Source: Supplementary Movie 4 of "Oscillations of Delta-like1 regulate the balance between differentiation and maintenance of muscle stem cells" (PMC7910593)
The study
The authors isolate mouse muscle fibres with their attached stem cells, culture them floating, and follow Dll1 protein in living cells by bioluminescence. They compare normal cells with cells whose Dll1 gene is altered.

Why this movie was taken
It shows a single activated stem cell on a fibre from a TxDll1f/type2 mouse (Pax7-IRESCreERT2; Dll1 type2/flox, tamoxifen-treated), after about 24 h of fibre culture. In the type2 allele, a cDNA encoding Dll1 fused to firefly luciferase is inserted into the Dll1 gene. This lengthens the transcript and adds about 0.1 h to transcription time. Left: bioluminescence with luciferin (white on black), reporting Dll1-luciferase. Right: bright field of the same area, showing the myofibre. One image every 10 min; exposure 9 min for bioluminescence, 30 ms for bright field. The yellow clock (hours:minutes) runs from 00:00 to 23:10. No scale bar is drawn.

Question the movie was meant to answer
How does the Dll1-luciferase signal of a single type2 mutant stem cell behave over time?

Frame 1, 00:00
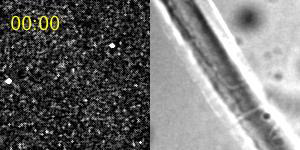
The system is a muscle stem cell on its host myofibre, where it must balance self-renewal against differentiation. In quiescence such a cell lies between the fibre membrane and the basal lamina. Isolating the fibre activates it, and in filmed fibre cultures the first division comes at any time from 24 to 48 h after isolation (PMC3157006). Activated cells display the ligand Dll1, which stimulates Notch in neighbours and so helps keep them undifferentiated; MyoD drives its transcription (PMC8376015). Earlier work reported that the repressor Hes1 oscillates in these cells with a period of about 2–3 h, periodically repressing MyoD and so probably Dll1. Such rhythms need unstable mRNA and protein and a well-tuned delay between transcription and feedback. The type2 allele, the only Dll1 copy left after recombination of the floxed one, lengthens that delay by about 0.1 h, so the movie asks whether Dll1 still pulses, stays steady or fades.

At the start the myofibre is straight and not hypercontracted, which suggests it survived isolation. No Dll1-luciferase source stands out along it, so the stem cell is making little or no Dll1, perhaps in a trough, although the background noise is high in this image and could hide a weak source. The two intense specks lie off the fibre and are probably detector hits. A small dark round body at the fibre's edge is the best candidate for the stem cell, but bright field alone cannot identify it.

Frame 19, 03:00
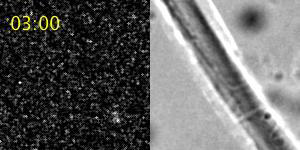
The stem cell has made and largely cleared one pulse of Dll1. Dll1-luciferase first rises above noise around 00:30–00:40, saturates the display from about 01:20 to 02:00, and is back near noise by 03:00. The mutant cell can therefore still switch Dll1 on strongly. On the way down the light halves about every 20–25 min, so synthesis must have dropped sharply and the existing fusion protein can last no longer than that, fitting an unstable protein. Returning repression by Hes1 probably shut transcription down, but Hes1 is not seen here, and an irregular transcriptional burst could look similar. A change in luciferin or ATP supply is a less likely cause.

One pulse does not make a rhythm; the test of the lengthened delay is whether others follow, at what spacing and size. In the study's movie of a normal single cell, a pulse takes about two hours at half height, so this one, at about an hour and a half, is not unusually long.

The light sits on the small dark round body at the fibre's edge, which is therefore probably the stem cell. Through this whole pulse it stays put, so its brightening and dimming are not caused by movement, and the fibre remains extended.

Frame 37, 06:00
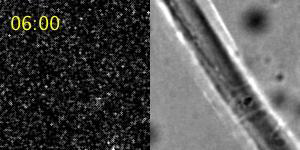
The stem cell now holds Dll1 at a low level while migrating over the fibre. Dll1-luciferase is lost in the noise from about 03:30 to 04:10, then returns as a weak, fluctuating source between 04:20 and 06:00, at roughly a tenth to a quarter of the first pulse. No second pulse approaching the first appears. With the reported 2–3 h rhythm a rebound might be expected by now, but the normal cell in the study's own movie takes about six hours between its first two large pulses, so this gap does not yet show that the longer delay has damped anything. A small, poorly resolved pulse remains possible, and focus changes as the cell rounds the fibre could dim it.

From 05:00 the faint source coincides with the dark round body, strengthening its identification as the stem cell. The body leaves its place soon after 03:00, travels roughly a fibre's width along by 05:00, then comes partly back while moving inward from the edge. Activated stem cells commonly crawl over the fibre in this way, probably by actomyosin-driven movement.

A second weak source near the fibre's edge at 05:30 and 06:00, where the fibre leaves the field, may be another Dll1-positive cell, but is unconfirmed.

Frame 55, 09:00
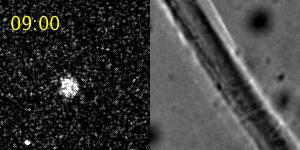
The stem cell has switched Dll1 on strongly again, in a second pulse. Dll1-luciferase is undetectable from 06:30 to 07:00, faint at 07:30, strong at 08:00, saturating by 08:30 and at least as high at 09:00, so it has not yet turned down. The rise within about an hour points to renewed Dll1 synthesis, probably as Hes1 repression lifted. A change in focus is unlikely, because the cell sits at nearly the same spot on the fibre at 07:00 and 08:00, dark and then bright.

The second rise begins nearly seven hours after the first. That is longer than the reported 2–3 h, but only slightly longer than the six hours between onsets in the normal cell filmed in the same study, so spacing alone does not mark this cell as abnormal. The mutant still makes large pulses, and two cannot tell a slow rhythm from irregular bursts.

The light tracks the dark body from 07:30, which confirms it as the stem cell. Between 06:20 and 07:00 it crosses the fibre to the opposite edge while Dll1 is at its lowest. It then advances along the fibre until 07:30, backtracks until 08:30 and reverses again, so it keeps crawling with Dll1 low or high. The suspected second Dll1-positive cell is not evident from 07:00.

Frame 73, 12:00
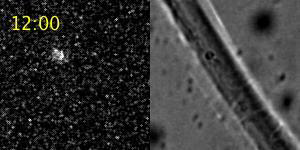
The stem cell has held Dll1 high for about two hours and then let it fall. Dll1-luciferase stays strong from 08:30 to 10:00, drops by 10:30, is weak at 11:00 and reaches its lowest between 11:30 and 11:50, though not lost as after the first pulse. Synthesis has probably been turned down again while unstable fusion protein is degraded, plausibly by returning Hes1 repression. This fall halves about every 50 min, half as fast as the first, so some synthesis probably continued, or the protein became more stable. The pulse lasts about three hours at half height, twice the first and longer than any of the normal cell's roughly two-hour pulses. Mutant pulses thus vary in duration, though two do not settle whether their timing is regular.

The cell moves from the fibre's edge to near its middle by 10:00, lingers and elongates around 11:10, then travels most of a fibre's width along and appears round at 12:00. Its light begins to climb there, which may be the first sign of renewed synthesis, although compaction or better focus could contribute. Rounding might precede division, but no daughters are visible.

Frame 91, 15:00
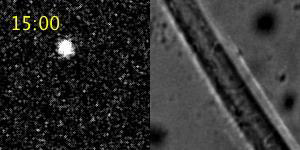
The stem cell has started a third Dll1 pulse before fully clearing the second. Dll1-luciferase climbs from 12:00 to 12:30, pauses at a moderate-to-high level until about 13:40, then climbs again and is still rising, with the display saturated, at 15:00. Synthesis is therefore outpacing degradation of the unstable fusion protein, probably because Hes1 repression has weakened again, but the approach takes three hours where the first pulse took about one.

The three rises begin near 00:30, 07:20 and 12:00, so the gaps (about 7 and 4.5 h) are unequal and the latest trough is shallower. The normal cell's onsets are also unequal, about 6 and 4 h apart, so uneven gaps are not by themselves a mutant trait. Its troughs, too, often keep some light.

The cell crawls along the fibre until 14:00, then turns back and nears the edge by 15:00, dark body and light moving together. From 12:20 to 13:10 a slender dark body lies against the round cell; it is probably a trailing process, but a neighbour or a dim daughter cannot be excluded, because the light does not resolve it. The fibre's appearance changes abruptly near 13:10–13:20, as if it rolled or shifted focus, yet Dll1-luciferase barely changes, so focus cannot account for the rise. Only one source is seen, so the rounding at 12:00 was not followed by a clear division.

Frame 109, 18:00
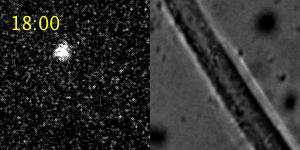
The stem cell drives Dll1 to its highest level so far and then begins to let it fall. Dll1-luciferase keeps climbing from 15:00, peaks around 16:30–17:00, then dims to about two-thirds of that by 18:00, still well above noise. Even the unsaturated rim of the source grows to the same peak, so the climb is real and not an effect of display clipping. Synthesis therefore outpaced degradation of the unstable fusion protein for more than four hours from 12:00 and has only now begun to lag. No trough interrupts the climb: the grainier light at 15:30 is the same amount of light spread over an elongating cell. The reported 2–3 h rhythm would have passed through a trough here, and the normal cell filmed in the same study, whose pulses last about two hours at half height, never stayed high this long.

Each pulse has outlasted the one before, so Hes1 repression may be returning less effectively, though Hes1 is not seen and three pulses are few.

The cell moves inward from the fibre's edge and then shifts little. Its compact dark body gives way near 16:00 to a broader, granular patch under the light, as if it flattened and spread, or changed focal plane. Spreading widens the source, but the total light rises as well. No division is visible.

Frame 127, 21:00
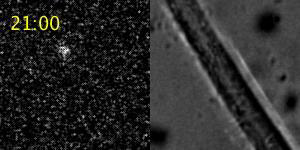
The stem cell is winding Dll1 down gradually. Dll1-luciferase is still strong and broad at 18:30, intermediate at 19:00 and 19:30, and by 20:00 settles at a weak but steady level, about a quarter of the peak, which it holds to 21:00. From the peak near 16:40 the light halves only about every hour and a half, whereas the first pulse halved every 20–25 min, so the fusion protein can be cleared far faster. Synthesis therefore probably tapered off, perhaps under weak or slow Hes1 repression, rather than stopping abruptly; a more stable protein is the alternative. Falling luciferin or cell health could also contribute; a fresh rise would argue against that.

The long high phase was thus still a transient, about six hours at half height, and not a switch to permanently high Dll1. The residual plateau shows that the cell now keeps a low rate of synthesis rather than shutting Dll1 off. The slightly sharper source at 21:00 carries no more light and is not a fourth rise.

The cell has stopped crawling, its light staying on the fibre within about its own width. It settled before the decline, having largely stopped travelling along the fibre by about 16:00 while Dll1 was still climbing, so falling Dll1 did not cause the stop. No second source suggests division.

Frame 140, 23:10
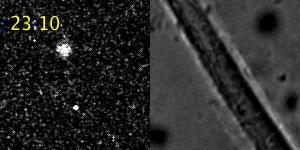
The stem cell is switching Dll1 on a fourth time. Dll1-luciferase stays weak and flat from 21:00 to 21:50, starts up near 22:00, is about twice as bright by 22:30 and brightest at 23:10, when the movie ends with the peak unseen. The cell barely moves, so synthesis has probably restarted as Hes1 repression eased, though refocusing could contribute. Recovery also argues against declining luciferin or cell health as the cause of the last fall.

Rises begin near 00:30, 07:20, 12:00 and 22:00, with gaps of about 7, 4.5 and 10 h, yet the three complete maxima fall near 01:40, 09:30 and 16:40, only 7–8 h apart. Dll1 in this mutant is thus neither steady nor lost; it fluctuates slowly, and pulse duration varies most, from about 1.5 to 3 to 6 h at half height. The normal cell filmed in the same study peaks 5–6 h apart with pulses of about two hours. Long, variable high phases therefore set this cell apart more clearly than spacing does. That fits a lengthened delay disturbing the feedback, but one cell of each kind cannot prove it. Neighbours would probably receive prolonged Notch input.

From about 22:20 a small dark body moves along the fibre's edge without evident Dll1-luciferase; it may be another cell or debris. The source stays single, so no division is evident.

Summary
An activated muscle stem cell displays Dll1 to stimulate Notch in its neighbours and help keep them undifferentiated. Earlier work reported that delayed repression by Hes1 and rapid loss of mRNA and protein give a 2–3 h rhythm in these cells. Here the only remaining Dll1 copy carries an extra 0.1 h delay. The cell began with no detectable Dll1-luciferase, then made a short pulse that rose from about 00:30, peaked near 01:40 and was nearly gone by 03:00. A low phase followed, faint or undetectable until about 07:20. A second pulse was high from 08:00 to 10:00 and fell to a minimum by 11:30–11:50. The third began near 12:00, paused, climbed to the highest level of the movie near 16:40 and was weak by 20:00. A fourth was rising from 22:00 to the end at 23:10. Synthesis therefore switched repeatedly between strong and weak, probably through changing Hes1 repression, which was not seen. The cell crawled back and forth along and across an intact fibre from 03:00, then settled from about 16:00, while Dll1 was near its maximum.

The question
In this type2 cell, Dll1-luciferase fluctuates slowly, with long high phases of very different length, and shows no clear 2–3 h rhythm. Rises begin about 7, 4.5 and 10 h apart, the three complete maxima lie 7–8 h apart, and the pulses last about 1.5, 3 and 6 h at half height. The troughs at 03:30–04:10 and 06:30–07:00, the shallower ones at 11:30–11:50 and 20:00–21:50, and the maxima near 01:40, 09:30 and 16:40 show this. The normal single cell filmed in the same study does not show large pulses every 2–3 h either: it peaks near 01:30, 07:30 and 12:20, but each pulse is only about two hours wide. The mutant cell therefore differs chiefly in how long Dll1 stays high. The movie answers partly: the behaviour of this cell is clear, and the unsaturated rim of the source confirms the main peaks, but saturation could hide small ripples, and one mutant and one normal cell, filmed with different exposures, cannot show that the longer delay is the cause.

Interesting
First, no clear division is seen by about 47 h of culture. In filmed fibre cultures 84% of stem cells divided between 24 and 48 h and 16% did not (PMC3157006), so this may simply be one of the minority. A slender dark body beside the cell at 12:20–13:10 could be a trailing process, a neighbour or a dim daughter. I am unsure; a nuclear reporter and EdU labelling in control and mutant cells would test it.

Second, each fall was slower than the last: the light halved about every 20–25 min after the first pulse, 50 min after the second and 90 min after the third. The first fall shows how fast the fusion protein can be lost, so later synthesis probably tapered instead of stopping, or Dll1 became more stable. Confidence is moderate, because peak heights are clipped; unsaturated quantification, nascent-RNA imaging and cycloheximide chase would separate these.

Third, the cell crawled with Dll1 both low and high, then spread and settled near 16:00 before Dll1 fell. Falling Dll1 therefore did not stop it. Settling might reflect stronger adhesion or progress toward differentiation. This is tentative; tracking many cells with a MyoD or myogenin reporter would test it.

